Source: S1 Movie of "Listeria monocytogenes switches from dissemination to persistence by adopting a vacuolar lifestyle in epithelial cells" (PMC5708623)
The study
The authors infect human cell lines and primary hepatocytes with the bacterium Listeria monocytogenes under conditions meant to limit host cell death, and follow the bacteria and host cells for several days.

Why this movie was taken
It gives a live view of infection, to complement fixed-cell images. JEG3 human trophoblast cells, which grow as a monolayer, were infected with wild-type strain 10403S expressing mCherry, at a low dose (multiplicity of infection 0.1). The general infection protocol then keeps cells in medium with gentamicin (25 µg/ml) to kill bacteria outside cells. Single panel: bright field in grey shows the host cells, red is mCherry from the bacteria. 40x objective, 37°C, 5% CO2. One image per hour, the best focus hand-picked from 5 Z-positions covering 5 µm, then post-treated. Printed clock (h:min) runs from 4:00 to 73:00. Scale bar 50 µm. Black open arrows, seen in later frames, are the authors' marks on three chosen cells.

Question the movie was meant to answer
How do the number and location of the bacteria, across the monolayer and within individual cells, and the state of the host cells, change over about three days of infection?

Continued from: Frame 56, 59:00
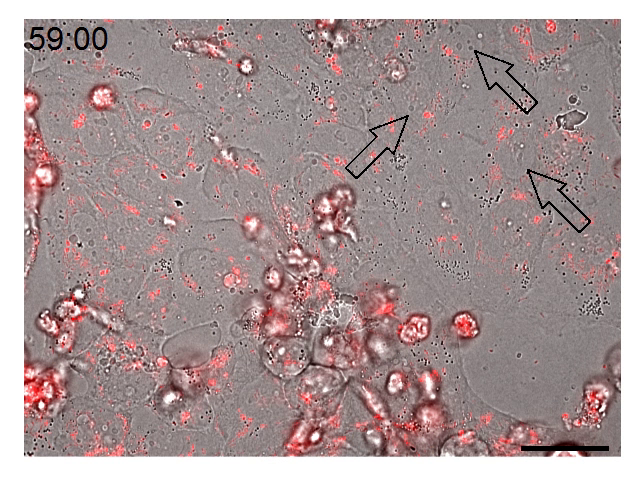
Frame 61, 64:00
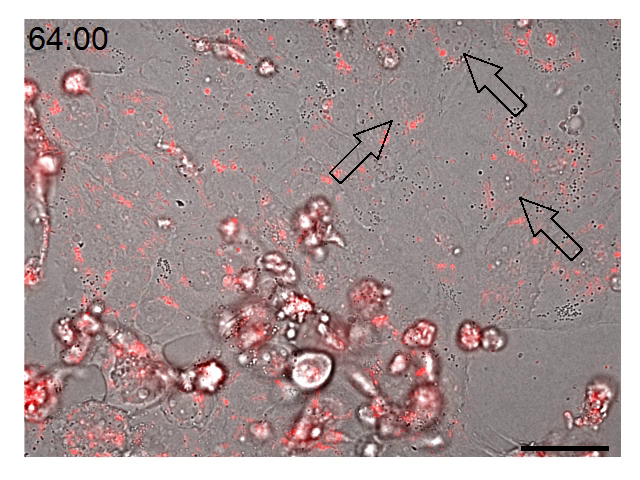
Infected JEG3 cells near the mound now round up in quick succession. The fan of *Listeria* seen at 59 h does not disperse: by 60 h it has drawn into one compact, blebbing body with fine retraction fibres, so it was a contracting neighbour rather than bacteria escaping. The vacuole-rich cell beneath does not recover its thick rim; its granular contents soften into a diffuse, mCherry-tinged remnant, as expected after membrane failure, though defocus adds to the blur.

Just left, an infected cell still spread beside the gap at 60 h becomes a spiky ball by 61 h and a refractile mass by 63 h. The lowest mound cell separates from its neighbours and tightens into a sharply rimmed sphere by 62 h, with bacteria inside. Its vesicle-filled neighbour loses its clear rim, perhaps through leakage. Dying hosts thus follow different courses even side by side.

The lower-right smooth area remains unclosed. The marked cells stay flat; the lowest shifts about 15 µm, so long-infected hosts probably still migrate. In the upper marked cell, *Listeria* is now mostly one compact spot beside the nucleus with a few dots around it, which fits clustering or capture in a vacuole.

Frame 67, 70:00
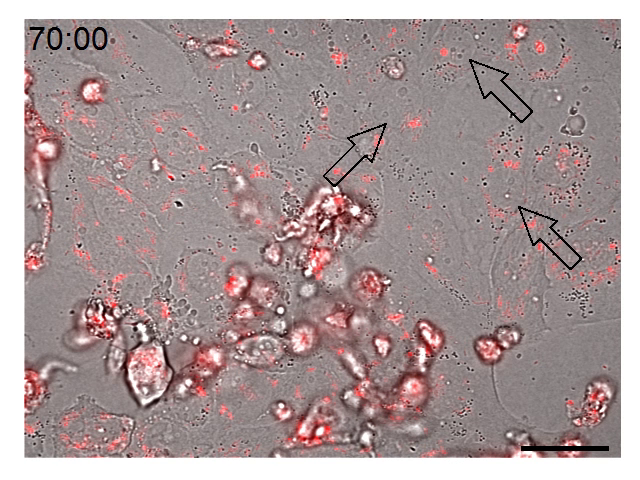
Infected JEG3 cells are still dying by contraction and then swelling. The rimmed sphere in the mound throws out large lobes at 65 and 66 h, draws back to a bright crescent by 67 h, and by 68 h is a small rimless remnant that keeps its *Listeria*. Its vesicle-filled neighbour, which I thought had leaked by 64 h, shows a clear oval outline again from 65 h.

The infected cell between the lower-left gaps contracts more slowly, becoming angular by 68 h and a taut, refractile diamond by 70 h, as if a few adhesions resist actomyosin pull. Around 69 h the upper clump gains a bacteria-rich, spiky mass while bodies below shift about 25 µm toward it, probably dragged by shared strands.

Repair continues: from about 68 h a thin edge advances into the lower-right smooth area, favouring a slowly closing gap.

The marked cells stay flat, with nuclei visible in two. Their *Listeria* forms a few discrete spots, and mCherry in that part of the sheet covers about 7%, roughly a quarter of its 28 h extent. The spots that remain are about as bright as earlier ones, so fading alone does not explain the loss; clearance and vacuolar confinement are both possible.

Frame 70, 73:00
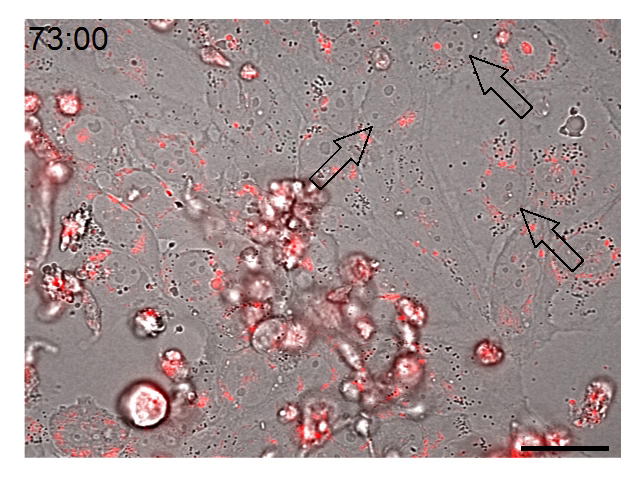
At three days, infected JEG3 hosts still die singly while others carry a reduced load of *Listeria* in an attached sheet. The taut diamond cell loses its corners by 71 h and is a smooth, bacteria-filled sphere by 72 h, so its last adhesions have probably released. Just above it, an infected cell already fringed with clear blebs at 70 h contracts within an hour into a spiky, refractile body, then compacts. Both withdrawals join and widen the lower-left smooth areas, supporting the gap reading. By 72 h another host at far left has condensed into a blebbing mass, and the upper clump's spiky mass has become grape-like lobes, suggesting late blebbing.

At lower right, the thin left edge moves roughly 15 µm inward by 73 h, so repair continues.

The marked cells stay flat with visible nuclei. Their few remaining *Listeria* lie mainly in compact spots, one of them single and round beside a nucleus, and mCherry over the field is steady near 24%, about half its one-day peak. In other work, *Listeria* in trophoblast cells stops using ActA and by two to three days is held in acidic, LAMP1-positive vacuoles (PMC5962784), also with strain 10403S in JEG3 cells (PMC13082608). That would fit this sparse, clustered pattern, though mCherry and bright field cannot show vacuoles or bacterial viability.

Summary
*Listeria* grows inside host cells and passes between them, while gentamicin should kill bacteria left outside. At 4 h, rare mCherry specks sit in a healthy JEG3 sheet. Two foci appear by 6 to 8 h and merge by 13 h; mCherry covers about 17% of the field then and 46% at 22 to 24 h. This contiguous advance fits ActA-driven spread, though no actin tails were resolved. The signal then falls steadily, to about 24% at 73 h.

From about 13 h some hosts shrink and become refractile, not all of them visibly infected. Others collapse later, one at a time, often within an hour after many hours spent flat. Several then swell smooth balloons that fade or disappear, most clearly at 23 to 29 h and 38 to 43 h, leaving bacteria-dense remnants. One large rimmed cell loses its rim between 58 and 59 h, but bacterial escape was never shown.

Meanwhile flat cells hold the sheet together and some migrate, although likely gaps persist or widen late. The three marked cells stay flat from 28 to 73 h, with fewer bacteria that gather into compact spots.

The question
The movie answers this partly. Bacterial number has two phases: spread to one day, then decline. Outside the dense clumps mCherry covers about 32% at 28 h and 10% at 73 h. Sharp frames near 40 h already show the fall, remaining spots keep their brightness, and a condensed remnant followed from 31 to 58 h loses only about 30% of its signal. Focus and fading therefore do not explain it all. Killing, dilution by host division, and infected cells leaving for the clumps cannot be separated.

Host outcome is clear but uneven: hosts collapse throughout, while infected flat cells with visible nuclei remain at 34, 49 and 73 h.

Location within cells is only suggested. mCherry is scattered at 24 to 28 h, and in compact spots near nuclei in marked cells from about 47 h. This fits the late acidic vacuoles described in trophoblast cells (PMC5962784), but neither channel shows membranes, bacterial division or viability. There is no uninfected control for host death.

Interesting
First, collapsing hosts balloon while bacteria stay in the condensed remnant. Loss of volume control could delay bacterial release. I am confident of the sequence, but not of leakage or the death pathway. Imaging every minute with propidium iodide, annexin V and inhibitors of caspases or pyroptosis, beside uninfected cells, would test it.

Second, dying hosts stick in clumps and several bodies shift together, near 35, 59 and 69 h. Shared strands may drag them, and retained corpses might reinfect neighbours. The clumping is clear; the cause and consequence are guesses. Actin and membrane labels, strand ablation, and differently coloured bacteria would help.

Third, surviving hosts lose most of their mCherry yet keep a few bright, compact spots. They may kill many bacteria while a protected minority persists in vacuoles. I am confident of the decline, not of its cause. LAMP1 and ActA labels, a growth reporter, a bleaching control and long-term tracking of single cells would test this.

